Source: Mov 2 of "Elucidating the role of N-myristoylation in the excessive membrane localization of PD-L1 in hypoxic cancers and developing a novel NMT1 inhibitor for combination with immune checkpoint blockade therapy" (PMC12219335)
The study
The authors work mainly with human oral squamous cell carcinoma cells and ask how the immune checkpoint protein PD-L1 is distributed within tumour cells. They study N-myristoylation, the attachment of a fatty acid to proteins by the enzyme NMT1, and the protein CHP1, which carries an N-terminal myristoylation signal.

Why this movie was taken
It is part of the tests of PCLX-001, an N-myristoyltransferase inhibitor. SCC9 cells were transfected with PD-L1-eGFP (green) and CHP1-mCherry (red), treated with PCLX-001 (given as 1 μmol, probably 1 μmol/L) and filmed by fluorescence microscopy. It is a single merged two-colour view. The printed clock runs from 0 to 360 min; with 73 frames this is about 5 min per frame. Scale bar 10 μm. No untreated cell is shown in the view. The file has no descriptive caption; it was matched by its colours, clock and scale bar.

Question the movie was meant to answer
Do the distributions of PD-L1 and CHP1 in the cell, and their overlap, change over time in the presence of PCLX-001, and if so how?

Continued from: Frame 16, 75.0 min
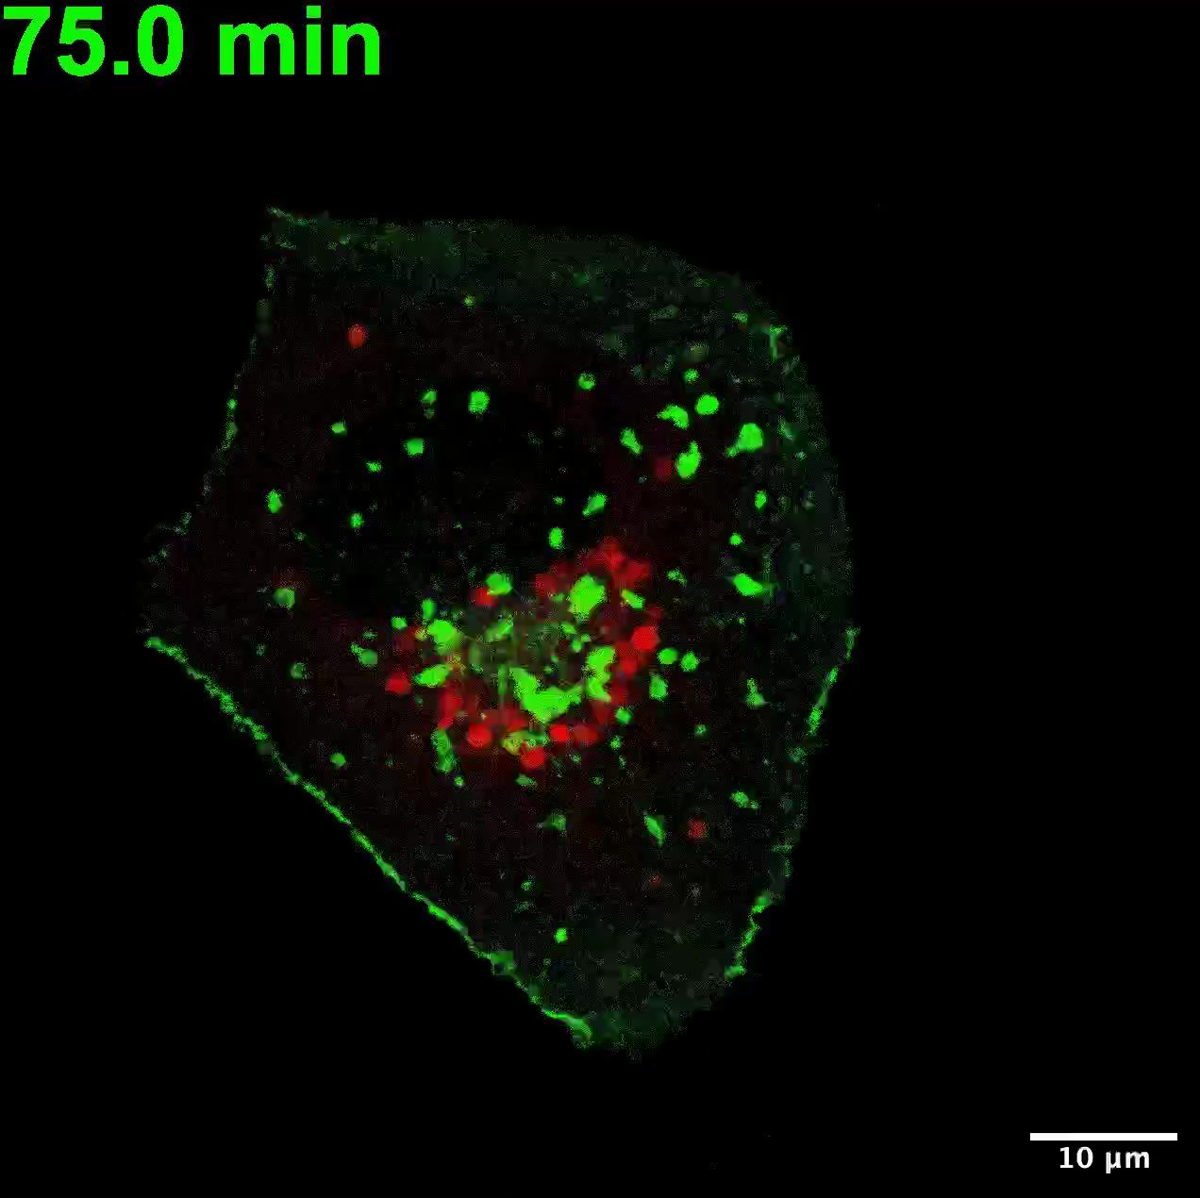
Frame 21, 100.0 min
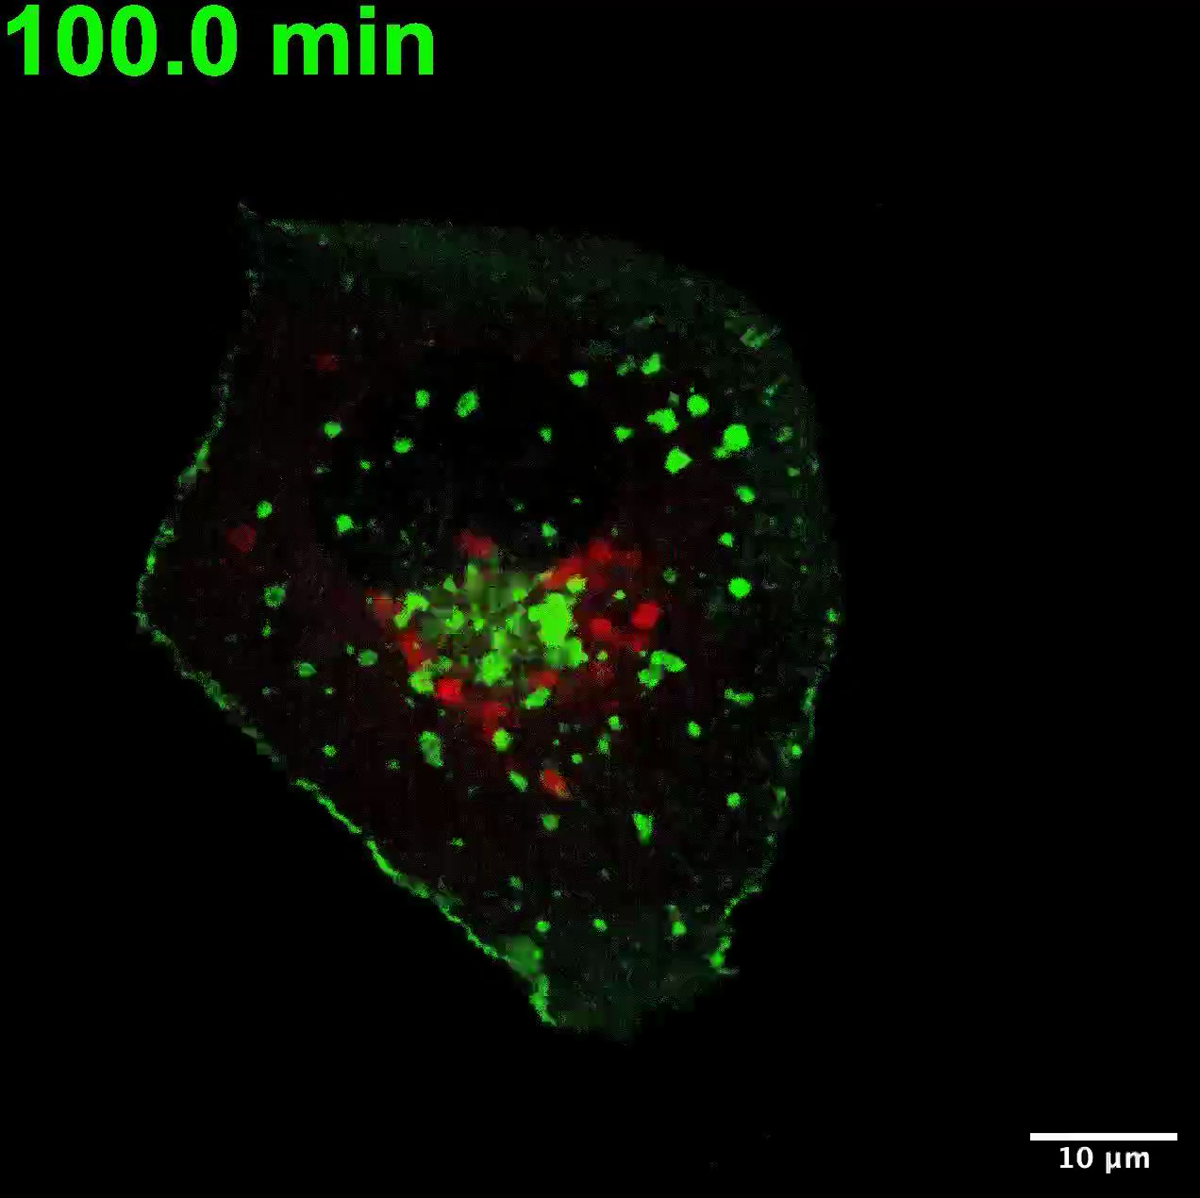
The cell is remodelling the CHP1 collar around its PD-L1-rich core, still without a lasting rise in overlap. The collar is nearly complete at 80 min, but by 100 min it has thinned and opened, mostly toward the tapered end. A CHP1 body appears outside it there at 90 min, touching PD-L1, and stays outside. Another appears beside the nucleus at 80 min and ends 5-6 µm nearer the side edge if it is the same body. Outward, probably kinesin-driven, transport could explain both, although some thinning may be vesicles leaving focus.

The core's broad PD-L1 patch breaks up by 85-90 min, and a new cluster forms on another side by 100 min, so what I described at 75 min was probably temporary crowding rather than fusion. The lone CHP1 body beyond the nucleus shows PD-L1 at 80-85 min, then mostly CHP1 alone, suggesting brief contact or chance superposition.

The core drifts a further 1-2 µm away from the tapered end, now about 7 µm from where it began, and the taper retracts by only about 1 µm and becomes blunter. The backward shift of the cell centre is therefore slowing. None of this distinguishes a PCLX-001 effect from normal traffic.

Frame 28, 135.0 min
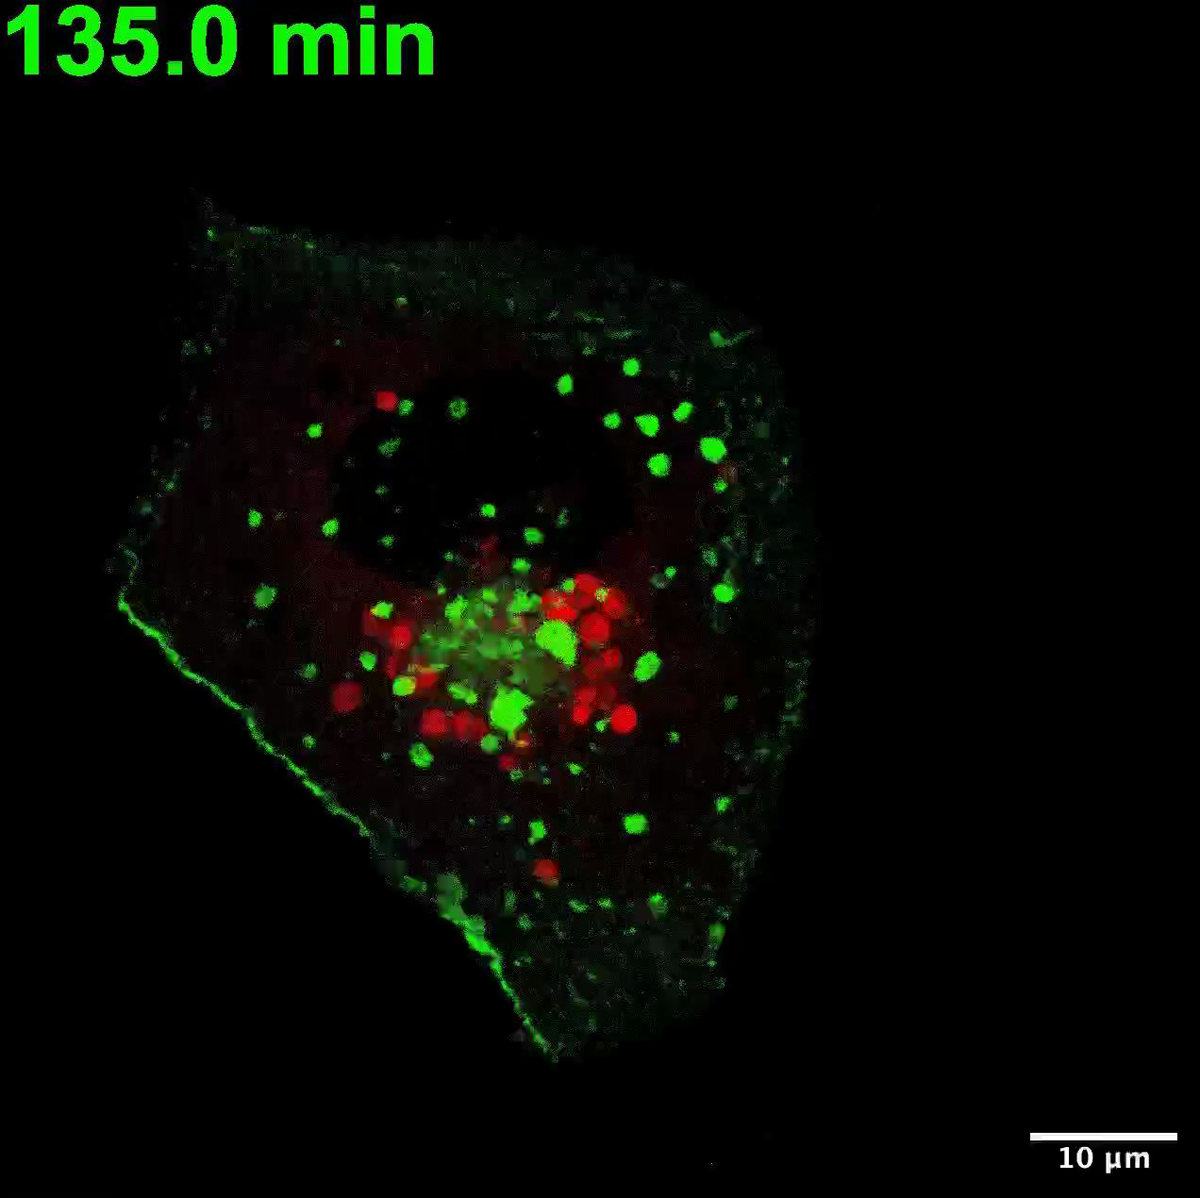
The cell is packing CHP1 vesicles around its PD-L1 core again, with the two proteins still mostly apart. From 120 min, round CHP1 bodies, many nearly 2 µm wide, crowd along the core's flanks, densest nearest the broad PD-L1-rich periphery. The thinning at 100 min was therefore temporary. Their clearer, fuller shape could reflect endosome or lysosome enlargement, possibly by fusion, but also better focus. Only small spots look mixed.

PD-L1 clusters condense into two compact bodies at the core's margin. The one present at 100 min changes shape but persists, so it is longer-lived than the earlier transient crowding.

Transport still runs both ways: the outlying CHP1 body moves about 8 µm toward the tapered end, pauses at 125-130 min, then slips about 3 µm sideways by 135 min. Another, if the same throughout, travels from the far corner to the nuclear edge. The nucleus and core, by contrast, have stopped moving away from the taper and barely shift.

PD-L1 stays continuous along one long edge but fades along others, perhaps because the shifting cell changes its contact or focus. A PCLX-001 effect remains unproven.

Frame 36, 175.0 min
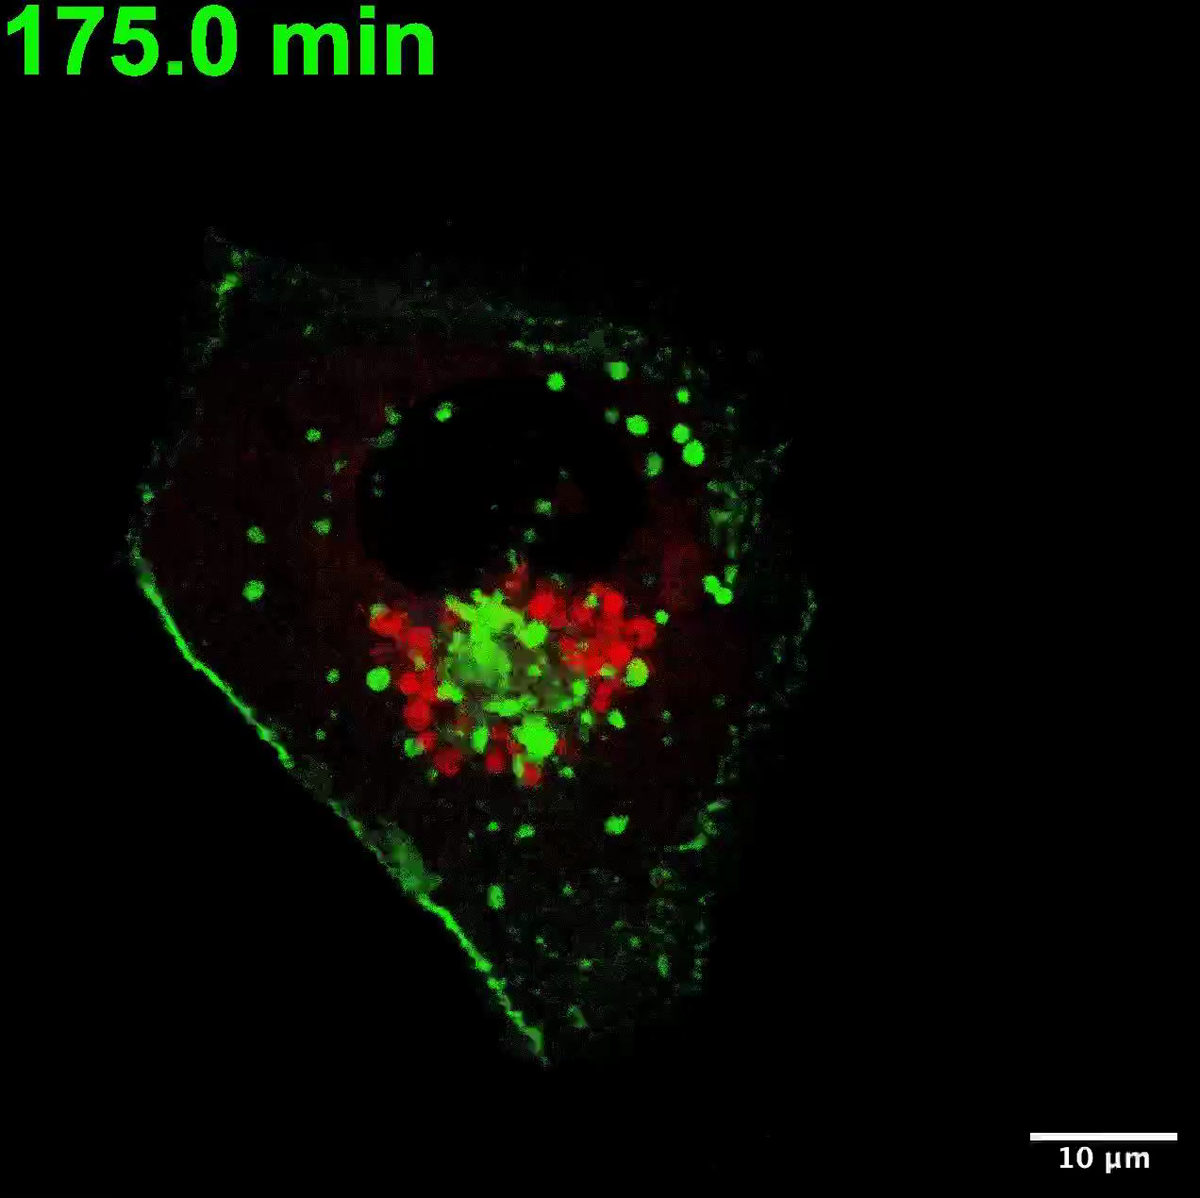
The cell is drawing its outlying CHP1 vesicles back into the collar, so central gathering now outweighs outward transport. The body stalled toward the tapered end stays put at 140 min, then reaches the collar by 155 min, about 6-7 µm away. This fits a dynein-driven run after a pause. Another isolated body near the collar is gone by 140 min, and the one beyond the nucleus slides along the nuclear border before disappearing from view; both may have joined the collar or left focus. By 175 min almost no stray CHP1 bodies remain.

PD-L1 still occupies the core, with only small mixed spots. One of the two compact PD-L1 bodies breaks up by 140 min, so its condensation was temporary, while the other persists toward the tapered end.

The margin beyond the nucleus draws inward by about 3 µm, probably through contraction or lost adhesion, while PD-L1 still lines the long edge. Tighter CHP1 clustering could reflect PCLX-001, but earlier collars also opened and reformed.

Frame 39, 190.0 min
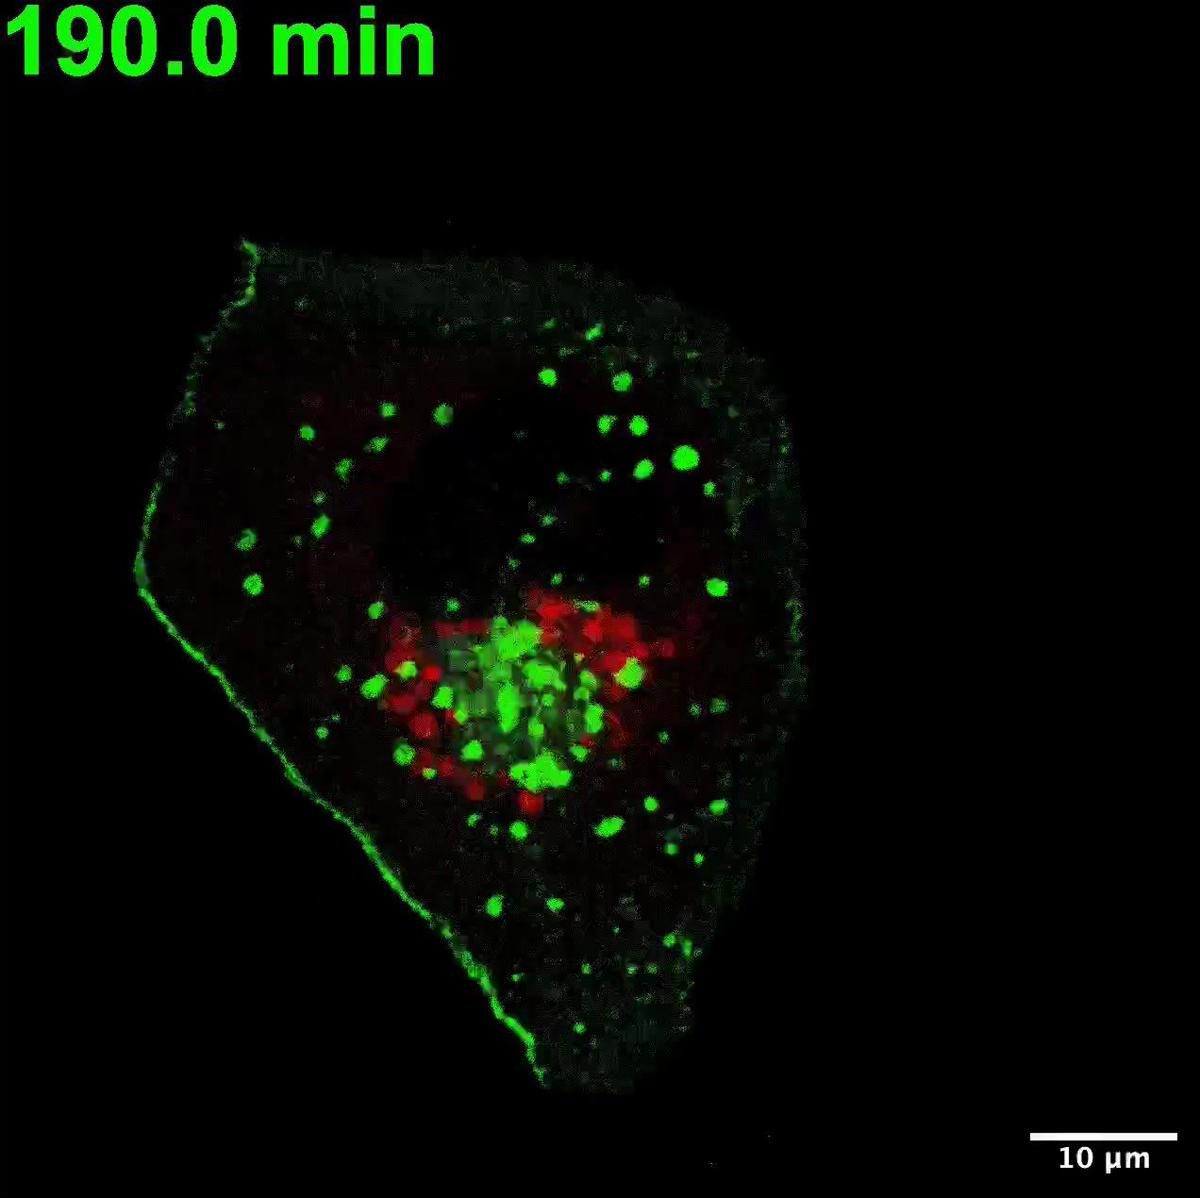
The cell is spreading and smoothing its margin while its nucleus and central endomembranes shift together. The nucleus, PD-L1 core and CHP1 collar move about 1.5-2 µm toward the tapered end, yet many peripheral PD-L1 vesicles barely move, so this probably reflects repositioning of the nucleus and microtubule centre rather than independent vesicle runs. The tapered end extends by nearly 2 µm, and the ragged margin beside the nucleus becomes a smooth sheet, fitting lamellipodial spreading. A PD-L1-rich fold on the long edge flattens by 185 min, and the surface line now runs on around the adjoining edge; focus may help.

PD-L1 in the core breaks from its broad patch into smaller bodies, while the compact cluster at its margin persists. Beyond the nucleus, two neighbouring PD-L1 vesicles touch at 180 min and appear as one larger round body by 190 min, suggesting fusion, though stacking could mimic it.

The collar thins and dims with diffuse CHP1, probably from focus. One large PD-L1 vesicle stays against it throughout, perhaps tethered, but general overlap has not risen.

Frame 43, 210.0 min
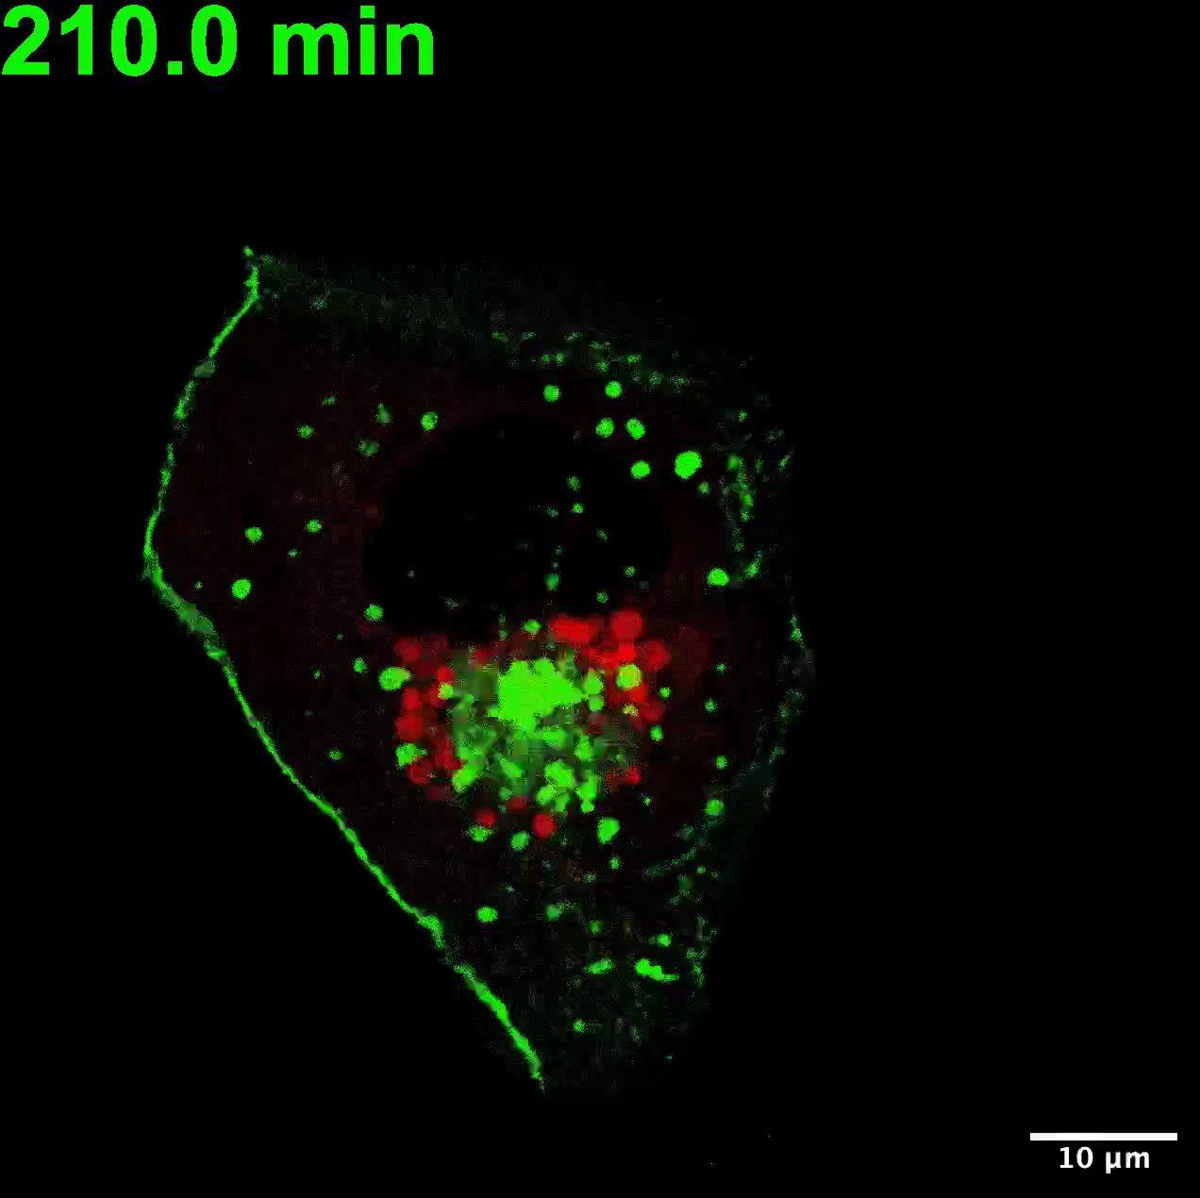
The cell is consolidating PD-L1 inside its central endomembranes while keeping most CHP1 outside. PD-L1 bodies on the core's nuclear side gather into a compact patch by 200 min, which widens to roughly 6 µm by 210 min, probably by crowding or fusion of Golgi-associated or endosomal carriers. The compact cluster toward the tapered end spreads, then loosens into smaller bodies by 210 min, so its long persistence did not mean permanent fusion. Nucleus and core advance by almost another 2 µm toward the tapered end, although that end itself holds still, so the cell centre moves forward within the cell.

CHP1 stays in round vesicles along the core's flanks, sparse toward the tapered end. One large PD-L1 vesicle keeps its place among them and carries a mixed signal, favouring lasting association or partial sharing over a chance passing; overlap elsewhere stays small.

Beyond the nucleus, the suspected fused PD-L1 vesicle stays as one unit but looks slightly lobed, so tight docking remains possible. PD-L1 now lines the long edge and the edge adjoining it more brightly and completely than at 175 min. The side margin turns from smooth to ragged, with fine PD-L1 puncta and streaks, perhaps ruffles or recycling carriers, though focus may contribute. No PCLX-001-specific change is evident.

